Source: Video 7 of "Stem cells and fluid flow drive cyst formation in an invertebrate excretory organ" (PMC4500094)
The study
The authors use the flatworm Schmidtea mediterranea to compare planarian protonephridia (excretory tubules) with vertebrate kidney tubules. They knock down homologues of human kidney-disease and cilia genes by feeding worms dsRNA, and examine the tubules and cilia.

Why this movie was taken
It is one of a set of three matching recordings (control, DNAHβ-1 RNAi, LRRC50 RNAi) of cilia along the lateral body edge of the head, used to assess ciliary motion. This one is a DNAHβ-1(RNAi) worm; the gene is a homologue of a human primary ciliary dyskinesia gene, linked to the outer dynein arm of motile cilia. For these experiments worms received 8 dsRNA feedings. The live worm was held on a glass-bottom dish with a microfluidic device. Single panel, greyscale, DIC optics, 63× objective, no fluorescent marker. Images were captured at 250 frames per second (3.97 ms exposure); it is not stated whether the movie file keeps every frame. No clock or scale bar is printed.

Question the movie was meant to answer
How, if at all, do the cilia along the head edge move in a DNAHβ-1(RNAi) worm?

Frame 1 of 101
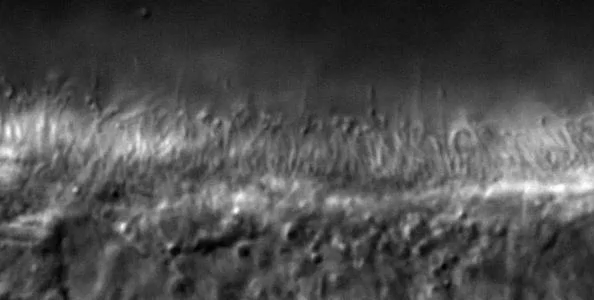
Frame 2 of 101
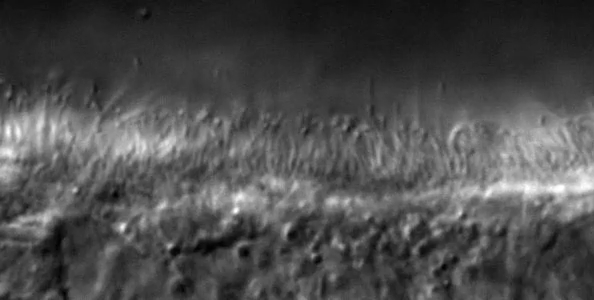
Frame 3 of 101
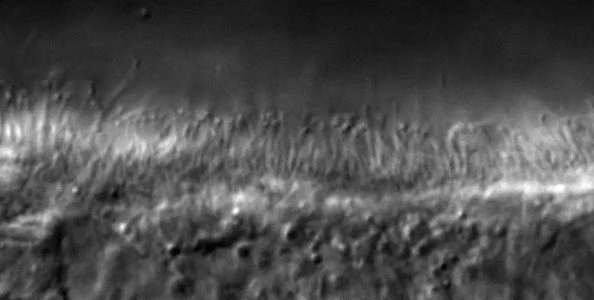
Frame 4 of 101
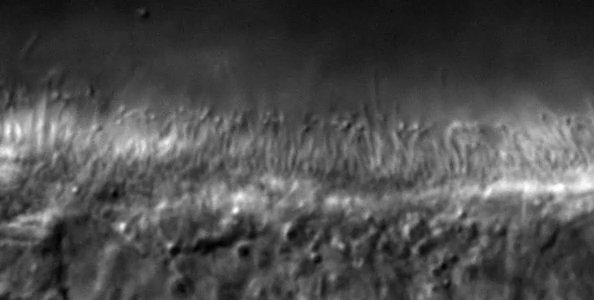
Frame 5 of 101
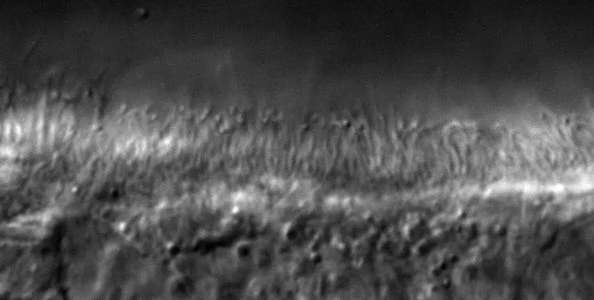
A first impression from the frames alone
Unusually tall, thin upright shafts recur at a few spaced sites, not just one. Seen: a thin tall shaft stands well above its neighbours at nearly the same site beside the long-cilia end in about frames 12-26, 49, 58, 63-78, 83 and 98-101. Similar tall shafts show mid-fringe in about frames 15, 23, 37-38 and 46, and near the arch site in about frames 1, 9-12, 43 and 86. The summary noted only the first site. Inference: a sparse population of longer cilia may be interspersed among the multicilia. They could be sensory-type cilia, which are known from planarian head margins in general, or motile cilia that pass slowly through an upright pose at favoured places. The spacing is what makes this more than one odd cilium.

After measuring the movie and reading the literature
Tall cilia keep reappearing at fixed edge sites
In one flatworm with slowed cilia, 22 of 31 large appearances of unusually tall cilia fell at three spots along the head edge, but the movie cannot tell whether these are longer or sensory cilia or ordinary ones seen upright or at another depth.

Most cilia along the head edge of this DNAHβ-1(RNAi) worm form an even fringe, but thin shafts sometimes rise above it. The deciding tests, length, base position and cell identity, cannot be run on this movie, so the cause stays open.

The first reader said the shafts recur at about three places. After drift removal, 22 of 31 large appearances fall at three sites, x=219, 361 and 443; 9 fall elsewhere. Sites chosen from the first third of the movie catch 11 of 19 later appearances, where chance gives 4.6 (p=0.002). Profiles of the three thirds agree (r=0.77 to 0.88, largest shifted null 0.40). Two sites are clear; the middle one is weak, 1.32 times the median. A cruder test with 99 small detections was not significant against an activity-weighted null that contains the sites themselves (p=0.84).

At x=219 a long shaft (46 frames) and a compact dot (34 frames) alternate. I read this as a cilium swinging in and out of the focal plane, so not a stiff bristle. This is clean at one of three sites. At x=443 the object is mostly a short rod, meeting the fringe in 3 of 60 frames, so its attachment is not shown. Only x=443 has a rhythm, about 14 frames, weakly significant; the other two have none.

Height is not length. The x=219 shaft stands 55-60 px above its neighbours, but a whole field of cilia at the left end is nearly as high, and the bases are hidden.

Of two other movies, LRRC50(RNAi) also has fixed tall places, all in its left 40%, but its cilia hardly move, so this is expected. Control has none, although the injected x=219 signal was recovered. A control cilium bent by fast flow could be missed. With one worm each, no effect of the knockdown can be claimed.

The source paper reports reduced beating with length apparently unaffected; neither Figure 7 nor its two supplements mentions tall shafts. The nearest paper opened says planarian sensory neurons bear one or two 9+2 cilia whose motility is unknown. That leaves a sensory reading possible. I favour slowed ordinary multicilia made visible by local geometry (about 55%) over longer, possibly sensory cilia (about 25%). What is seen is site recurrence and motion in one worm; the special population is untested.

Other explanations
1. Sparse longer cilia, possibly sensory. About 25%. For: fixed sites; solitary shafts, two converging in frames 98-100; sensory neurons with one or two 9+2 cilia reach the planarian surface. Against: none seen in control where an upright one would be detected, though one bent by fast flow could hide; length not separable from depth; no identity marker. A stiff, permanently upright cilium is excluded at x=219, where it swings and shortens.

2. Abnormal length or posture caused by knockdown. About 10%. For: 2 of 2 knockdown movies, 0 of 1 control. Against: one worm each; paper reports length unaffected.

3. Passive cilium pushed by neighbours. About 5%. Only 1 of 3 sites has a weak rhythm, which cannot separate driving from being driven.

4. Drift, debris or camera pattern. About 5%. Against: drift removed; shafts move and change length; shafts at 219 and 361 meet the fringe in 21 and 30 frames. For, at x=443: joined to fringe in only 3 of 60 frames, so a cilium with an out-of-focus base is likely there but attachment is not shown.

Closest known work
Nearest: PMC4799839 (opened), S. mediterranea basal body review. Same: sparse sensory cilia, one or two per neuron, among multicilia; 'whether sensory cilia are motile or not is unknown'. Differs: EM-based, no live edge movement, no greater length in the passages read. What is left as new is only the live description: tall cilia recurring at two clear and one weak site in one knockdown worm.
PMC8662385 (opened): cites MacRae 1967 for presumed chemosensory cells with 1-2 cilia between epithelial cells, differing slightly in width; no lengths in passages read.
PMC12626421, PMC11448475 (opened): peripheral ciliated mechanosensory neurons mapped by gene expression, cilia not filmed.
PMC10002865 (opened): review; lateral cilia beat can be filmed, PCD beats may be slow or disordered; sensory-neuron cilia share motile ultrastructure.
Rompolas et al. 2010: seen only as a reference, not opened.

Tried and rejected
Went against or failed: 99-fragment clustering against the activity-weighted null, p=0.84; rhythm at two of three sites not significant; pixel autocorrelation gave no usable beat period; x=443 shafts joined to the fringe in only 3 of 60 frames and long in 13, so 'tall shaft' is weak there; middle site only 1.32x median; 9 of 31 appearances off-site. Tracing shafts to their bases was not possible. The frame-by-frame counts use a low threshold (x=219 'present' in 99 frames), so small compact counts include noise. My first report said every site alternates dot and shaft; narrowed to x=219. The control injection tests an upright shaft only. Eight searches of titles and abstracts make absence in print weak evidence.

